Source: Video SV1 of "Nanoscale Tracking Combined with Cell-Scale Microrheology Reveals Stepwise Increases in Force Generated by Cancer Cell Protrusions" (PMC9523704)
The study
The authors develop a way to measure the forces that invasive breast cancer cells (MDA-MB-231) exert in 3D culture. Cells are embedded in a basement-membrane-based matrix (Matrigel, 8.0 mg/mL). Protrusion-tip detection is combined with tracking of fluorescent beads in the matrix and magnetic-probe measurements of local matrix mechanics.

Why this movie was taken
It illustrates the tip-detection step, at the fast end of the imaging intervals. Left: the cell in the red fluorescence channel (TRITC; the dye is not specified), with the outline found by the edge-detection software in orange. The green dot is not explained; it may be the tracker's centre point. Right: a plot of displacement (µm) against time (s) that fills in as the movie runs; its zero point and sign convention are not stated. Beads and magnetic probes are not shown. Images were taken every 6.5 s; the plot runs from 0 to about 1085 s, so the 81 movie frames may not include every image. No scale bar.

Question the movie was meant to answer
How does the edge of a cancer-cell protrusion move over time when imaged every few seconds?

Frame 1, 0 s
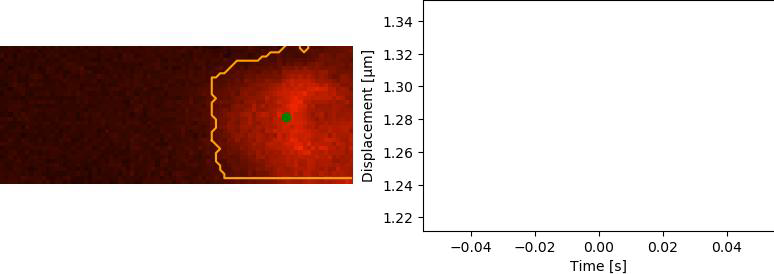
An invasive breast cancer cell (MDA-MB-231) is pressing a blunt, rounded front into the dense Matrigel around it, and only this end of the cell is in view. Matrigel is a laminin- and collagen IV-rich mesh whose pores are much smaller than a cell, so an advancing cell must deform the gel, cut it with proteases, or do both. In other work, such cells extend protrusions by actin polymerisation or by pressure-driven blebbing, grip the matrix through integrins, and pull with myosin II. Protrusion and contraction compete, so an edge can advance, stall or retract within seconds to minutes. Sampling every few seconds should show which of these dominates here, and whether the edge creeps steadily or fluctuates.

For now the cell offers only a starting position. Its signal fades gradually toward the matrix, probably because the front thins and curves out of focus, so the detected boundary lies in dim signal and its small notches need not be real membrane features. A brighter curved band lies behind the front, around a slightly dimmer interior; that could be the nucleus or another dye-excluding region, but the unspecified dye cannot settle it. The displacement plot is still empty, so no direction of movement can be assigned yet.

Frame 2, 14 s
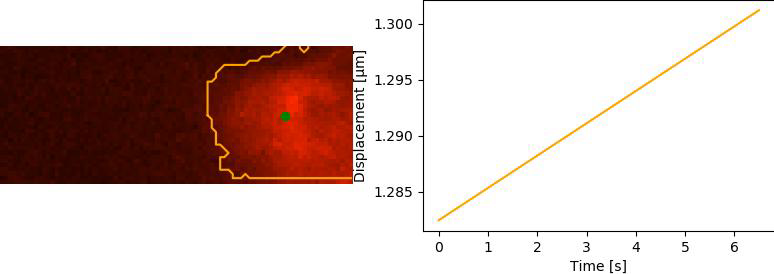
The cell front has barely moved, and no burst of protrusion or retraction is visible. The plot's own clock puts this frame at 6.5 s, and its only interval shows a change of about 0.02 µm, or roughly 3 nm/s. In other cells a bleb grows by a micrometre or more within several seconds, so nothing here looks like rapid, pressure-driven blebbing. Such a small shift could be slow actin-driven pushing against the gel, elastic give in the Matrigel, or simply measurement noise; one interval cannot separate them.

The outline bulges slightly into the matrix along one part of the front and draws back along the neighbouring part. Different parts of a cell cortex can push and pull independently, but these shifts lie in the dim rim, where noise alone could move the detected boundary. The dimmer interior persists behind the bright band, so it is probably a real structure, though still unidentified.

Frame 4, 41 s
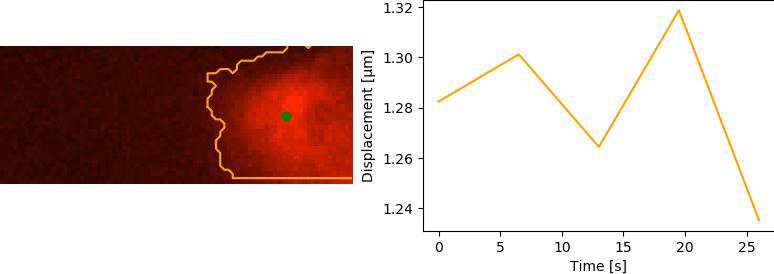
The cell front is holding its place, with no sustained advance or retreat up to 26 s on the plot's clock. Displacement reverses at every sample, with steps growing from about 0.02 to 0.08 µm, and ends only about 0.05 µm below its start. The rise in the first interval was therefore not the beginning of a steady push.

Cortical actin and myosin could be making the front jitter against the elastic gel, but a signal that flips at each 6.5 s sample is also what detection noise gives, and any faster cellular rhythm would be under-sampled. The outline favours caution: its notches in the dim rim change from one image to the next, while the front's farthest reach stays almost unchanged. The last drop is the largest, about 13 nm/s, and could be a real retraction only if later points continue it.

The dimmer, rounded interior persists behind the bright region, so the cell body shows no clear shift with the edge.

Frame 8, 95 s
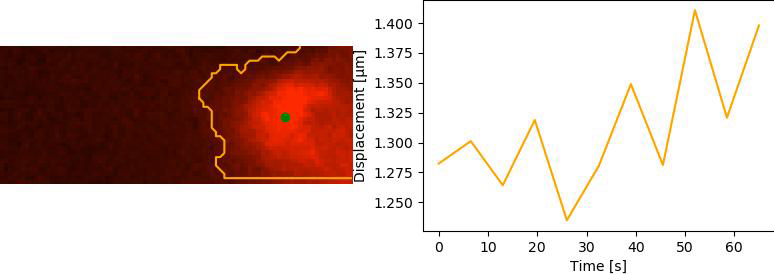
The cell front is still jittering in place; it may be edging into the Matrigel, but no push is established. From 26 to 65 s on the plot's clock, displacement climbs from about 1.24 to 1.40 µm, roughly 4 nm/s, and successive peaks and troughs both rise. The whole gain is only about twice the size of a single-sample swing, however, so jitter alone could produce it. The drop at 26 s reversed immediately, so it was not a sustained retraction.

The outline reaches farther into the matrix along one part of the front, but only in the latest image, whereas the plot peaked earlier, at 52 s, when the farthest reach had not changed. The trace therefore follows the marked centre of the outlined front rather than its farthest tip, and it rises when that centre shifts toward the matrix.

Slow actin polymerisation against a yielding gel would fit this pace if the rise continued. The bright region behind the front has also intensified, though, and brighter signal or a focus change could shift the detected edge outward without membrane movement.

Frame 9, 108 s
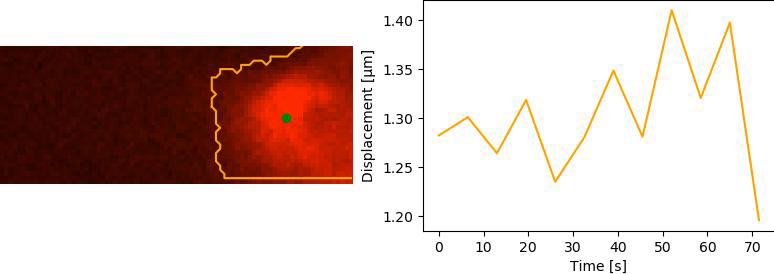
The cell front has dropped back: displacement falls from about 1.40 to 1.20 µm between 65 and 71.5 s on the plot's clock, slightly below its starting value. At roughly 31 nm/s this is the largest step so far, and it wipes out the preceding rise in a single sample. The small extension into the matrix has disappeared while the neighbouring front has hardly moved, which suggests that a local part of the edge withdrew. Falling displacement with a retreating outline also supports reading a rise as advance.

The region behind the front stays bright, so overall dimming is unlikely to explain the retreat, although noise in the faint rim still could. If the withdrawal is real, myosin II pulling on cortical actin, loss of integrin grip, or elastic recoil of the deformed Matrigel could each produce it. Without myosin, adhesion or bead signals these cannot be separated, and a single point does not yet establish a lasting retraction.

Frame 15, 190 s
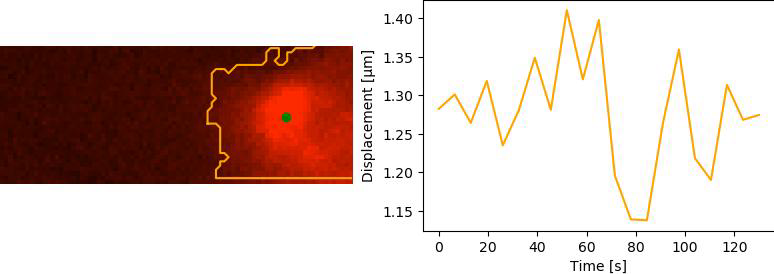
The cell front is fluctuating about a nearly fixed position rather than invading: displacement stays low for about 20 s, then recovers, ending near 1.28 µm at 130 s on the plot's clock, essentially its starting value. After bottoming near 1.14 µm at 78-84.5 s, it climbs to 1.36 µm within 13 s (about 17 nm/s), followed by smaller swings. Because some falls and rises now span two samples, independent detection noise explains them less well, although focus drift could also produce them.

Alternating actin-driven pushing and myosin pulling, with elastic Matrigel resisting and rebounding, would fit, but no rhythm is established. The outline's farthest reach hardly changes, and even bulges near the 110 s trough, while the marked centre shifts away from the matrix in that trough. A fall in displacement therefore means that the front as a whole, on average, lies farther back; it does not report the farthest tip.

The curved bright band has become a more compact patch and the dimmer interior is less distinct, so dye redistribution or a focus shift may be influencing the detected edge.

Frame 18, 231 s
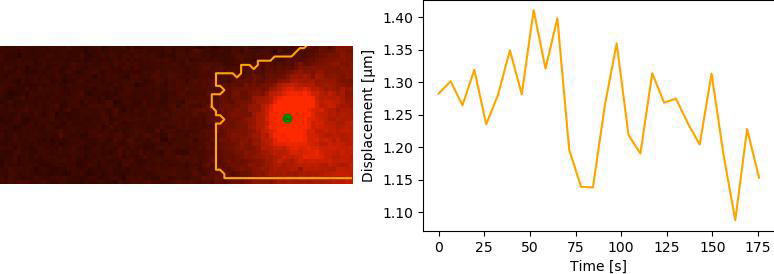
The cell front is still not invading: it fluctuates in place, now with a slight lean toward lower displacement. Successive peaks shrink from about 1.40 to 1.23 µm between 65 and 169 s on the plot's clock, and one fall of about 0.22 µm over 13 s (roughly 17 nm/s) reaches the lowest value yet, 1.09 µm at 162.5 s. It rebounds at the next sample, so no lasting retraction has occurred.

At that minimum the outline briefly sends a narrow point into the matrix, gone by 175.5 s, while the flank beside it has drawn back and the marked centre lies farther from the matrix. Different parts of the edge can thus move in opposite directions, and the trace reports their average rather than the farthest tip.

The bright region has condensed further while its trailing arm fades. Dye-rich cytoplasm or an organelle cluster may be shifting, perhaps under actomyosin tension, but focus drift could do the same.

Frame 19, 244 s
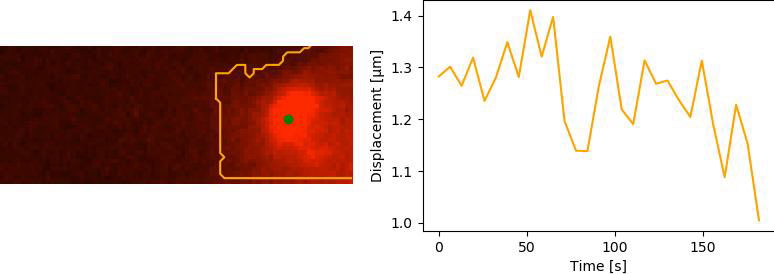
The cell front is probably drawing back slowly, with its jitter on top. Displacement falls from about 1.23 to 1.00 µm between 169 and 182 s on the plot's clock (roughly 17 nm/s), a new low. The previous rebound was only partial and the last two troughs are successively deeper, so the front is starting to leave the nearly fixed position it has held until now.

The outline also withdraws slightly along the middle and lower front, losing its small bulge, while the upper corner holds. The marked centre edges away from the matrix with it, so falling displacement and a retreating outline agree. The edge shift is small, probably no more than about half a micrometre, and lies within the flicker seen so far.

Myosin II contraction outpacing actin polymerisation, or weakening integrin grip, would fit a stepwise pull-back. The bright patch behind the front stays compact without obvious dimming but has itself moved slightly rearward, as retracting contents would; focus drift remains possible.

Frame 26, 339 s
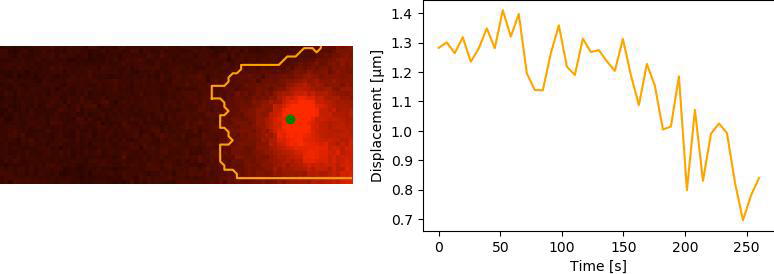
The slow drawing-back has continued, now with larger swings: displacement falls from about 1.31 µm at 150 s to 0.84 µm at 260 s on the plot's clock, averaging roughly 4 nm/s, with a low of 0.70 µm at 247 s. Between 195 and 215 s it flips by 0.25-0.39 µm at each sample, up to about 60 nm/s, with no matching jump in the cell body, so detection noise is likely there. The later fall from 227.5 to 247 s spans three samples and is a better candidate for real movement.

The whole front is not retreating, however. The farthest point of the upper front still reaches about as far into the Matrigel as before, while the flank behind it has drawn back by roughly 1 µm and stayed back in the last several images. The part of the front next to the edge of the view changes only within its usual flicker.

The bright patch has shifted rearward and regained its trailing arm, so its earlier condensation was reversible. Actomyosin may be pulling dye-rich cytoplasm rearward while part of the front stays anchored, but focus drift could also shift the signal.

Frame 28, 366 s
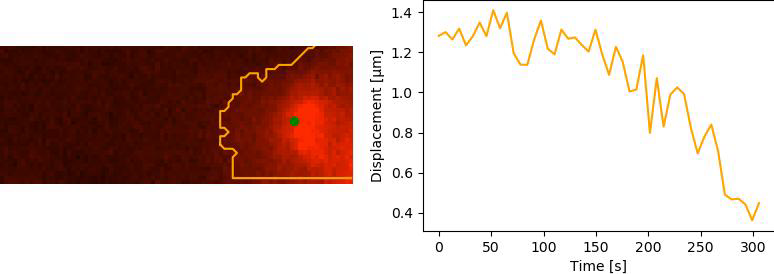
The cell front is now drawing back in a clear step, then nearly pausing. Displacement drops from about 0.84 to 0.49 µm between 260 and 273 s on the plot's clock (roughly 27 nm/s), hovers near 0.47 µm for some 13 s, and ends at 0.45 µm after a dip to 0.36 µm. Because the loss has lasted over several samples, jitter alone explains it poorly.

The upper front, which I described as anchored at 339 s, has now withdrawn, leaving a narrower, sloping front whose middle still holds its reach. The marked centre shifts slightly rearward and away from the lost shoulder, so the trace probably follows the front's overall shape more than its farthest tip.

Local myosin contraction or integrin release, followed by remaining adhesions or cortical tension taking the load, would fit a step and pause. The bright region has also shifted rearward and its trailing arm has merged into it, consistent with cytoplasm moving back, though focus drift could still contribute.

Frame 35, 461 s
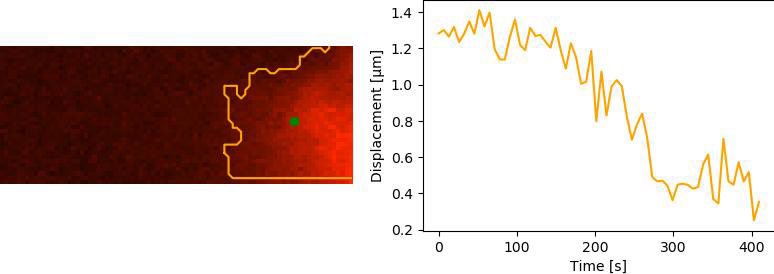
The cell front has stopped drawing back and is holding near its retracted position, with renewed jitter. Displacement stays close to 0.44 µm until about 332 s on the plot's clock, then swings mostly between 0.35 and 0.6 µm. It jumps to 0.70 µm near 364 s (about 54 nm/s) and dips to 0.25 µm near 403 s, ending at 0.36 µm. The jump coincides with a squared-out upper shoulder and a marked centre slightly nearer the matrix, but it reverses at the next sample, so it is a brief local push at most, or noise.

Behind the front, the compact bright patch has spread and receded toward the cell body by about 2 µm, while the outline keeps its reach and the marked centre hardly moves. The trace therefore reports the shape of the front and not the dye. Dye-rich cytoplasm may be flowing rearward behind an anchored cortex, though defocus could also blur the patch. A balance between actin pushing, myosin tension and the gel's resistance would fit the stall.

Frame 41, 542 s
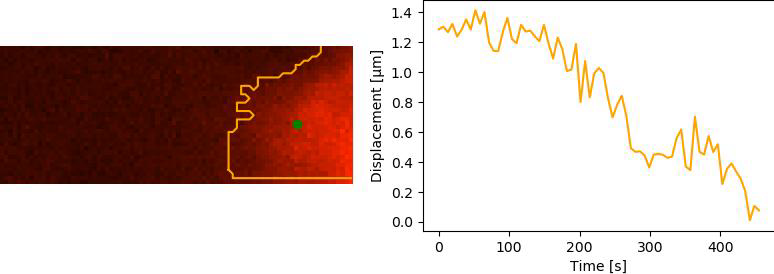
The cell front has resumed drawing back, so the stall I described at 461 s was a pause between two retraction phases. On the plot's clock, displacement falls through four consecutive samples, from about 0.39 to 0.01 µm between 416 and 442 s (roughly 15 nm/s, fastest in the last step at about 31 nm/s). It recovers only to 0.08 µm by 455 s. A run in one direction is harder to blame on independent noise than the earlier swings.

The retraction is uneven. The upper shoulder gives way to a slope, while the lower front flickers but keeps most of its reach. The marked centre shifts slightly rearward and is farthest back near the minimum, again suggesting that the trace follows the front's overall shape rather than its farthest tip.

Myosin-driven contraction with adhesions yielding locally, or elastic recoil of the gel, could produce this step-pause-step pattern. The dye-rich region stays bright, arguing against simple signal loss, though focus drift remains possible.

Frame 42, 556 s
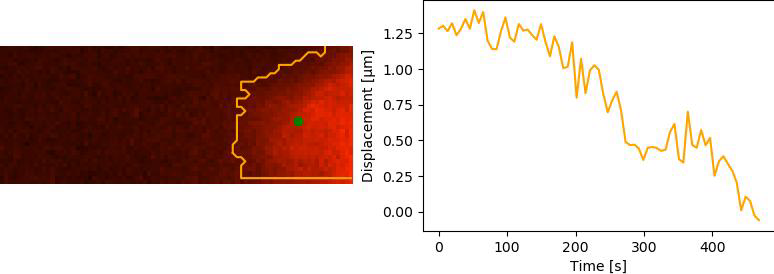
The cell front is still drawing back, but more slowly. From 455 to 468 s on the plot's clock, displacement falls from about 0.08 to -0.06 µm (roughly 10 nm/s), and the last step is gentler than the one before. The small recovery at 449 s was therefore not a reversal. Crossing zero has no known biological meaning, because the reference point is unstated. The net loss since the start is about 1.3 µm, averaging 3 nm/s, far slower than many of the single-sample swings.

The lower front, which kept most of its reach at 542 s, has now pulled in, while the upper shoulder has filled out again. The retreating part of the edge thus seems to shift along the front, as if local actomyosin tension or integrin grip were changing from place to place. These edge shifts are only one to a few image pixels in dim signal, so flicker could contribute. The dye-rich cytoplasm hardly changes, making a sudden loss of signal an unlikely cause.

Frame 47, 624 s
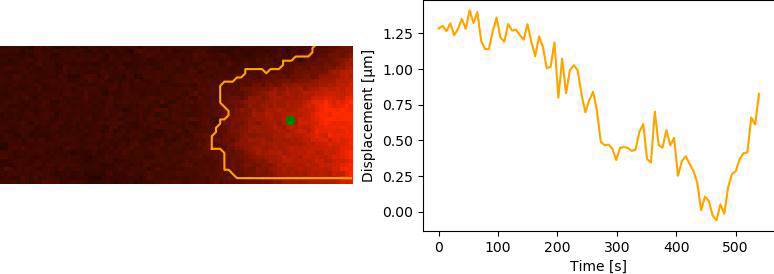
The cell front has switched from retracting to pushing back into the Matrigel, the clearest sustained advance so far. On the plot's clock, displacement bottoms near -0.06 µm at 468 s, wavers until 481 s, then climbs to about 0.83 µm by 540 s. That is roughly 14 nm/s, about three times the average retraction rate, and regains around two-thirds of the loss, with short pauses between steps.

The middle of the front moves into the matrix more than twice as far as the marked centre does, or roughly 2 µm if the trace and the marked centre share one scale. The whole visible front takes part, and it advances least where it leaves the view. Because the centre averages the outlined front, the trace understates what the leading part achieves.

Actin polymerisation outpacing myosin tension would fit this pace, which is slow for a bleb; the cell may also be re-entering gel it had already deformed. Dye-rich cytoplasm extends forward into the formerly dim rim, consistent with the protrusion filling, though refocusing could also brighten it and shift the detected edge outward.

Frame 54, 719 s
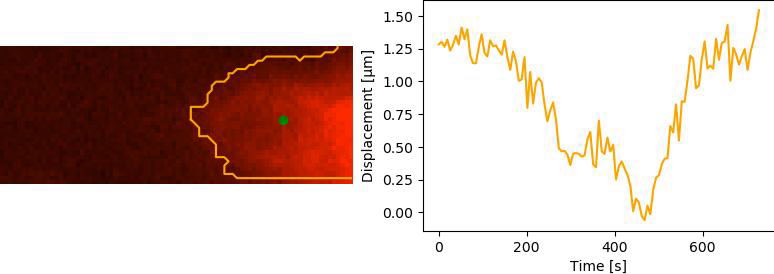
The cell front has regained everything it lost and is now pushing slightly past its earlier peak. After a brief dip near 546 s on the plot's clock, displacement climbs to about 1.20 µm by 572 s, so the recovery from the minimum averages roughly 12 nm/s. The front then stalls for about 130 s, jittering mostly between 1.0 and 1.4 µm, before rising over four consecutive samples from about 1.09 to 1.55 µm (702 to 726 s, roughly 19 nm/s). The new high is only about 0.14 µm above the old one, so it needs later support.

The apex advances several image pixels into the Matrigel and moves toward the upper side. The upper flank widens while the lowest corner lags, and the marked centre follows forward. Actin polymerisation probably dominates locally, with the stall marking a renewed balance against myosin tension and gel resistance. Re-entering softened or displaced gel could explain the quick recovery, but no beads show this. The brightest cytoplasm stays behind the dim leading region, weakening my idea that the protrusion was simply filling with dye.

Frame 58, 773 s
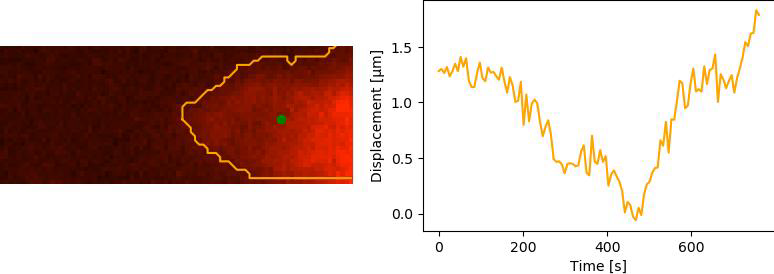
The cell front is now pushing into gel beyond its earlier reach, so the small new high at 719 s was the start of a real advance. On the plot's clock, displacement rises in steps from about 1.55 to 1.83 µm between 728 and 754 s (roughly 11 nm/s), then slips only to 1.79 µm by 760 s. That is about 0.4 µm above any value before the retraction, so refilling space the cell had just vacated no longer explains the push.

The apex stays blunt through most of the interval while it extends, by roughly 1 µm, and the marked centre moves only slightly forward. A sharp point with a drawn-in lower flank appears only in the last image, so it may be a brief focused push or edge noise. The forward extension fits actin polymerisation, probably with cortical tension or gel confinement shaping the flanks, but nothing here separates that from slow swelling. The dye-rich cytoplasm remains well behind with little net change, so brightening alone is an unlikely cause, though the dim tip still carries edge-detection noise.

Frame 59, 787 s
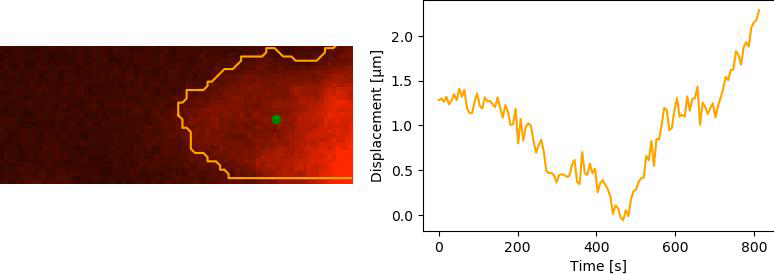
The cell front is still advancing into gel it had not reached earlier in the movie, but it is now widening as it goes. On the plot's clock, displacement slips to about 1.68 µm near 767 s, then climbs to about 2.29 µm by 812 s (roughly 13 nm/s). That is about 1 µm above the start. The pace has stayed near 10 nm/s since about 700 s, with only brief setbacks, so pushing has outweighed pulling for nearly two minutes.

The apex gains only about 0.4 µm, while both flanks move outward and the tip turns blunt, so the sharp point of the previous image did not last. Actin assembly across a broad front, or pressure-driven swelling at a pace slow for a bleb, could both fit. The marked centre moves forward with the front, while the brightest cytoplasm stays behind and favours the lower side, so dye brightening near the tip does not readily explain the advance.

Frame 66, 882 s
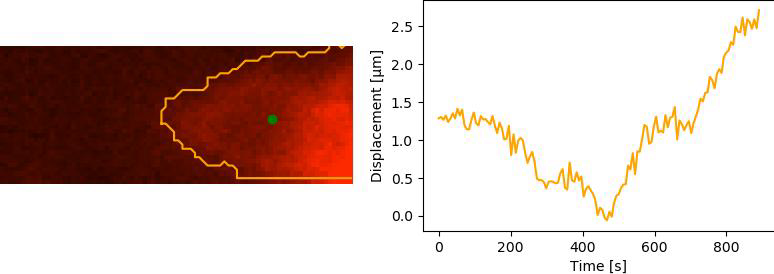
The cell front is still pushing into new gel, but the fast phase has ended. On the plot's clock, displacement climbs from about 2.29 to 2.5 µm by roughly 825 s, jitters mostly between 2.4 and 2.6 µm for nearly a minute, then reaches about 2.72 µm at 890 s. The interval averages near 5 nm/s, but since 825 s the underlying trend is only 1-2 nm/s, and the latest high is a single sample that needs confirmation. The plateau gives back little ground, so the front seems to hold what it gains.

The apex flickers between blunt and pointed before ending roughly 1.8 µm farther into the Matrigel, and the region just behind it is narrower than at the start of the interval. A narrowing flank behind an advancing tip favours local actin-driven pushing over uniform swelling. The slowing could reflect greater gel resistance or rising myosin tension, neither measured here.

Dye-rich cytoplasm brightens toward the lower rear and its leading limit moves forward by about 1 µm, though it remains well behind the tip. Cell contents may be following the protrusion, or focus may have shifted.

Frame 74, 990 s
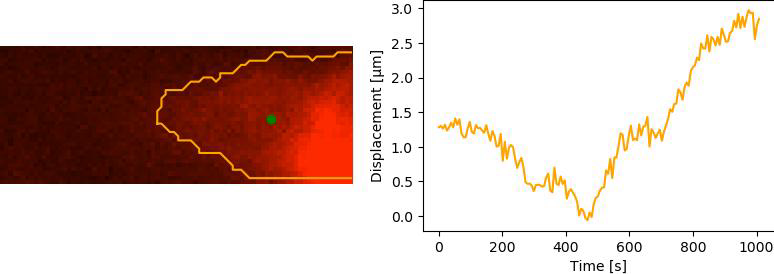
The cell front is still gaining ground in the Matrigel, slowly and with large jitter. On the plot's clock, displacement slips from 2.72 to about 2.5 µm near 910 s, peaks near 2.97 µm around 975 s, drops to about 2.56 µm, then recovers to 2.85 µm by 1007 s. Measured from end to end the gain is only about 1 nm/s, because the interval starts on a spike; the trend through all samples is just over 2 nm/s. The front is therefore creeping on rather than stalling. The sharp drop reverses almost at once, so it does not show the start of retraction.

The tip advances only about 0.4 µm, and the front beside the edge of the view draws back, while the marked centre hardly moves. Actin pushing probably only slightly outweighs myosin tension and gel resistance, neither measured here.

Dye-rich cytoplasm has brightened strongly in the lower rear and its leading limit has moved forward by more than 1 µm, farther than the tip itself. Cell contents may be catching up with the protrusion, although brightening or focus drift could also push that limit forward.

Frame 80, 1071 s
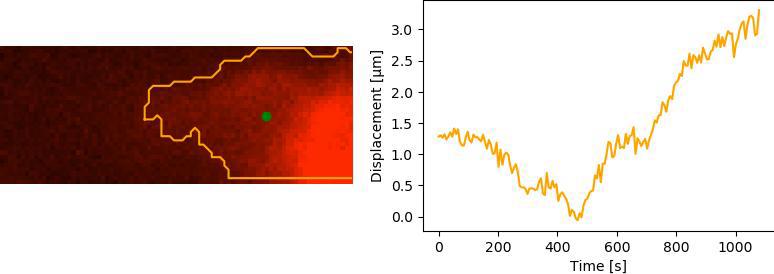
The cell front keeps advancing slowly into the Matrigel, with swings larger than before. On the plot's clock, displacement climbs from about 2.85 to 3.2 µm by 1050 s, dips to about 2.9 µm near 1070 s, then jumps to 3.3 µm. Read from end to end this looks like 5-6 nm/s, but the final jump is a single sample; the trend through all points is about 3 nm/s, close to the pace since 825 s.

A narrow point extends from the tip by about 1046 s and is gone by 1072 s, when the tip lies nearly 2 µm farther back; displacement dips at the same time. The cell may have sent out and withdrawn a thin, actin-rich extension, although edge noise in the dim rim could contribute. The upper flank widens, and the front beside the edge of the view recovers the ground it had lost. Actin pushing across much of the front probably outweighs myosin tension, with the gel yielding. The brightest cytoplasm remains behind and now holds its position.

Over the movie, the front's centre retracted about 1.3 µm, then advanced over 3 µm in ten minutes. This slow, stepwise movement fits shifting actin-myosin balance better than rapid blebbing, although neither protein was imaged.

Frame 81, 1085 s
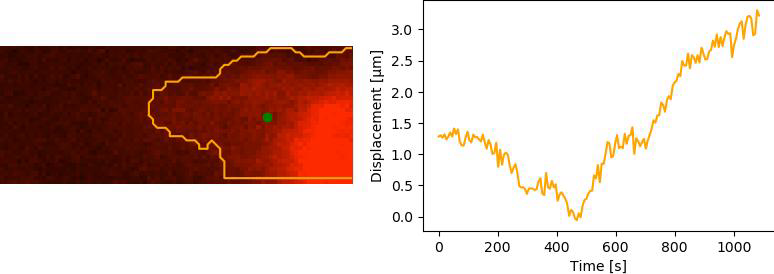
The cell front is holding its advanced position as the movie ends, with no sign of a new retraction. On the plot's clock, displacement slips only from about 3.3 to 3.2 µm in the last sample. The jump flagged at 1071 s has therefore mostly held, though it only returns the front to its level near 1050 s, so it was not a fresh burst of pushing.

The tip rounds off and withdraws by about half a micrometre, the notch beneath it fills, and the front beside the edge of the view edges forward by about as much. Cortical tension could be smoothing the tip, but changes this small in the dim rim are within the flicker seen throughout. The marked centre and the dye-rich cytoplasm stay put.

Overall, the front's centre ends about 1.9 µm beyond its start, and the tip probably more than 6 µm beyond, if both share one scale. The slow trends lasting minutes probably reflect shifts between actin pushing and myosin pulling against the gel, whereas much of the sample-to-sample jitter may be detection noise. Without bead or myosin signals, the forces behind each phase remain inferred.

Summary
The cell front moves by a changing balance: actin assembly probably pushes it into the Matrigel, while myosin tension, adhesions and gel resistance hold or pull it back. None of these was imaged. On the plot's clock, the front jittered near its start for about 150 s, then drew back about 1.3 µm in steps, pausing from roughly 275 to 415 s and reaching its minimum near 468 s. It then reversed, recovered by about 572 s, stalled until about 700 s, and advanced into gel beyond its earlier reach, at about 9 nm/s until 825 s and about 3 nm/s to the end. The blunt front became a narrower protrusion with a lobed tip, while the brightest cytoplasm stayed behind it.

The trace is the position of the centre of the cropped outline, nearly step for step; it is neither the tip nor the dye distribution. A centre moves less than the edge it averages. If both share one scale, the tip drew back about 2 µm, then advanced about 9 µm, ending more than 6 µm beyond its start. The plotted values therefore understate tip motion about threefold.

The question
Partly answered. The edge does not creep steadily: it moves in minutes-long phases of retraction, pause and advance, with jitter at nearly every 6.5 s sample. On the plot's clock, the images at 0 and 130 s show the near-stationary start, 468 s the most retracted front, 760 s the tip beyond its earlier reach, and 1085 s the advanced front. The trace gained about 3.3 µm from its minimum in ten minutes, averaging 5 nm/s; the tip probably averaged nearer 14 nm/s.

Outline and trace cannot confirm each other, because one is computed from the other. The advance has independent support: new signal appears in gel ahead of the old front while the distant background barely changes. The retraction is less secure, because signal near the front fell as the bright patch left the view. The fast jitter is not resolved, since dim-edge noise could produce much of it and only about half the samples have an image. True speed needs a scale bar, and one cell cannot show what is typical.

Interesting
1. The front reversed near 468 s and overshot its old position. Retraction may reset adhesions or actin assembly, or the cell may reuse loosened gel before entering new gel. In plastic basement-membrane-based gels, MDA-MB-231 cells make cycles of protrusion and retraction that open channels before they migrate (PMC6175826); whether this Matrigel yields in that way was not shown. The reversal is clear; its cause is a guess. Image F-actin, myosin and beads together, and inhibit myosin or Arp2/3.

2. The advancing front narrowed gradually after about 650 s. Its width a few micrometres behind the tip fell by roughly 40%, whereas the sharp points at 760 and 1046 s were brief. Pushing may become focused at one site, or the gel may confine the flanks. I am confident of the overall change in shape, but not of the small notches, and the crop hides part of the cell. Use 3D membrane imaging, and vary matrix density or block proteases.

3. During retraction the bright cytoplasm receded about 5 µm, more than the front did. It stayed back while the dim protrusion extended, then brightened in the lower rear and moved forward about 2 µm from roughly 812 to 1046 s. A thin, actin-filled front may advance first and bulk contents follow later, perhaps because the nucleus or organelles are held back. Confidence is low, as focus drift or thickness could explain it. Test with a nuclear label, a volume dye and confocal stacks.

